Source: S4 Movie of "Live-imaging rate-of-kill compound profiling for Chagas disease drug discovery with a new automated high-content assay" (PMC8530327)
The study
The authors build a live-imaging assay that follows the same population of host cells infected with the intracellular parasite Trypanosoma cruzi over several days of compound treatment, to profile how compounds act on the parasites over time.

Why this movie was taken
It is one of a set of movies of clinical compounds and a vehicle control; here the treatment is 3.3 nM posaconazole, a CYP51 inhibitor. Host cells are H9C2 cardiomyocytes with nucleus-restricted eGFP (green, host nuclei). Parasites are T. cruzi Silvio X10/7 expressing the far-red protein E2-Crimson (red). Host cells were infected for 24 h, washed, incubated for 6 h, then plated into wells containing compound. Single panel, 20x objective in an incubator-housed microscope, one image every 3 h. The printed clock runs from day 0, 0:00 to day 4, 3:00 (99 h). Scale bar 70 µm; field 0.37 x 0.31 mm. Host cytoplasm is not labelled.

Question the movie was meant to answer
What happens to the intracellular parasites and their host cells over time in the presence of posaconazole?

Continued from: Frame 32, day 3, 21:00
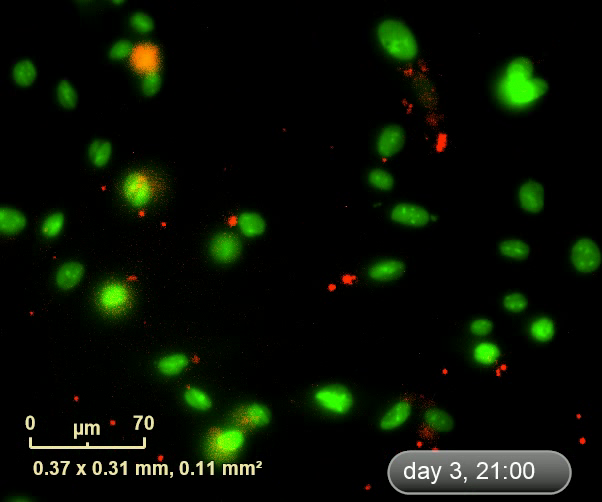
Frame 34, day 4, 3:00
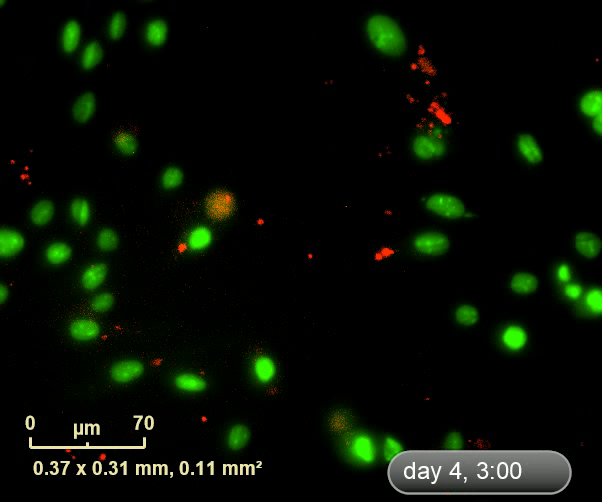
By the end, at 99 h, 3.3 nM posaconazole has left a mostly viable host population with few parasites, but it has not visibly emptied every host. E2-Crimson covers only about a tenth to a seventh of its plateau area, less than at the start. Roughly 35–38 nuclei are in view, mostly smooth, and only about one in eight has a cluster close by, against more than half at 0 h. Beside the centre, the split parasite pieces have come back together into a clump about 12 µm long, travelling some 30 µm with the same nucleus. It covers less than half the area it did at 63 h, with little further change since 93 h. Intracellular amastigotes thus persist without regrowth, though fluorescence cannot prove viability.

Below the large nucleus of the host that earlier trailed eGFP, the bright parasite clump remains amid more separate spots; dispersal, breakdown or some replication could explain this. One rounded host filled with both signals has vanished and another has dimmed, probably through detachment or leakage.

The thick, bilobed eGFP body opened into separate nuclei, so it was overlapping or dividing cells, not a dying host. Elsewhere, two small bright nuclei could be new daughters or apoptotic fragments. Slow action fits posaconazole in other work, where washed-out cultures of this strain relapsed (PMC6057682).

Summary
*T. cruzi* amastigotes live and divide in the host cytosol and make their own sterols for their membranes. Posaconazole blocks that synthesis at CYP51, but existing sterols probably delay its effect; in other work several parasite divisions were needed before it killed (PMC6057682). At 0 h, just over half of the H9C2 nuclei had small E2-Crimson clusters nearby. The parasites then multiplied: the area covered by E2-Crimson roughly doubled by 9–12 h, reached three to four times its starting value by 24 h and four to six times by 36 h. It stayed level until about 54 h, then fell to about half the plateau by 66 h and a tenth to a seventh by 99 h, below where it began.

From about 33 h the most loaded hosts contracted, and by 51–54 h some were smooth, parasite-filled spheres, probably dying cells. Nuclei in view fell from 60–70 early on to about 40 at 54 h and 30 or fewer by 63–78 h, through host loss, emigration or both. The two spheres followed longest had gone by 93 h, by rupture, fading or drift. At 99 h roughly 35–38 mostly smooth nuclei remained, with parasite clusters persisting beside a small minority.

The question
With 3.3 nM posaconazole present, parasites grew for about a day and a half, stopped expanding, and declined from about 54 h without being fully cleared. The companion movies support a drug effect. In the vehicle well, growth was similar for about 12 h but continued to roughly eight to fifteen times the starting area by 48 h, filling most hosts, and scattered parasites resembling released forms covered the field by the end. Nifurtimox and benznidazole instead cut the signal within 6–12 h and nearly removed it by 48 h, with host numbers fairly steady. Posaconazole's slow action therefore differs from both. I identified no swimming trypomastigotes under posaconazole, though 3 h intervals would miss brief release.

These are single fields, so detachment of loaded hosts, migration and dilution by host division contribute to the decline by an unknown amount, and E2-Crimson can outlast parasite viability. The dose also matters: 3.3 nM is close to the roughly 2.5 nM that halves Silvio X10/7 growth over 120 h in Vero cells (PMC6057682), so incomplete clearance may partly reflect modest exposure.

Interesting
Heavily loaded hosts became smooth spheres, one of which stayed bright for about 30 h without obvious bursting. Vehicle hosts also round up, so the drug is not required, but many there remained spread at 48 h with far fuller cytoplasm. High load alone therefore doesn't explain the early rounding; dying parasites, local crowding or cell stress might. I am fairly confident of the rounding but unsure of its cause. Membrane-integrity and caspase dyes, plus minute-scale imaging in replicate wells, would test it.

Load diverged early: some clusters became dense blocks while others stayed small. Unequal invasion, host metabolism or parasite dormancy could explain this. I am confident of the divergence, less so of unequal division rates. Tracking cells with labelled cytoplasm and a parasite division-dilution dye would separate them.

A clump beside one central nucleus lost more than half its area between 63 and 99 h, splitting and rejoining on the way, yet never disappeared. It could hold drug-tolerant, arrested or dead parasites being slowly degraded; persistence is moderately certain, viability unknown. In other work Silvio X10/7 relapsed even after 16 days of posaconazole (PMC6057682). Drug washout with regrowth imaging, plus a viability reporter and DNA-synthesis labelling, would distinguish these.

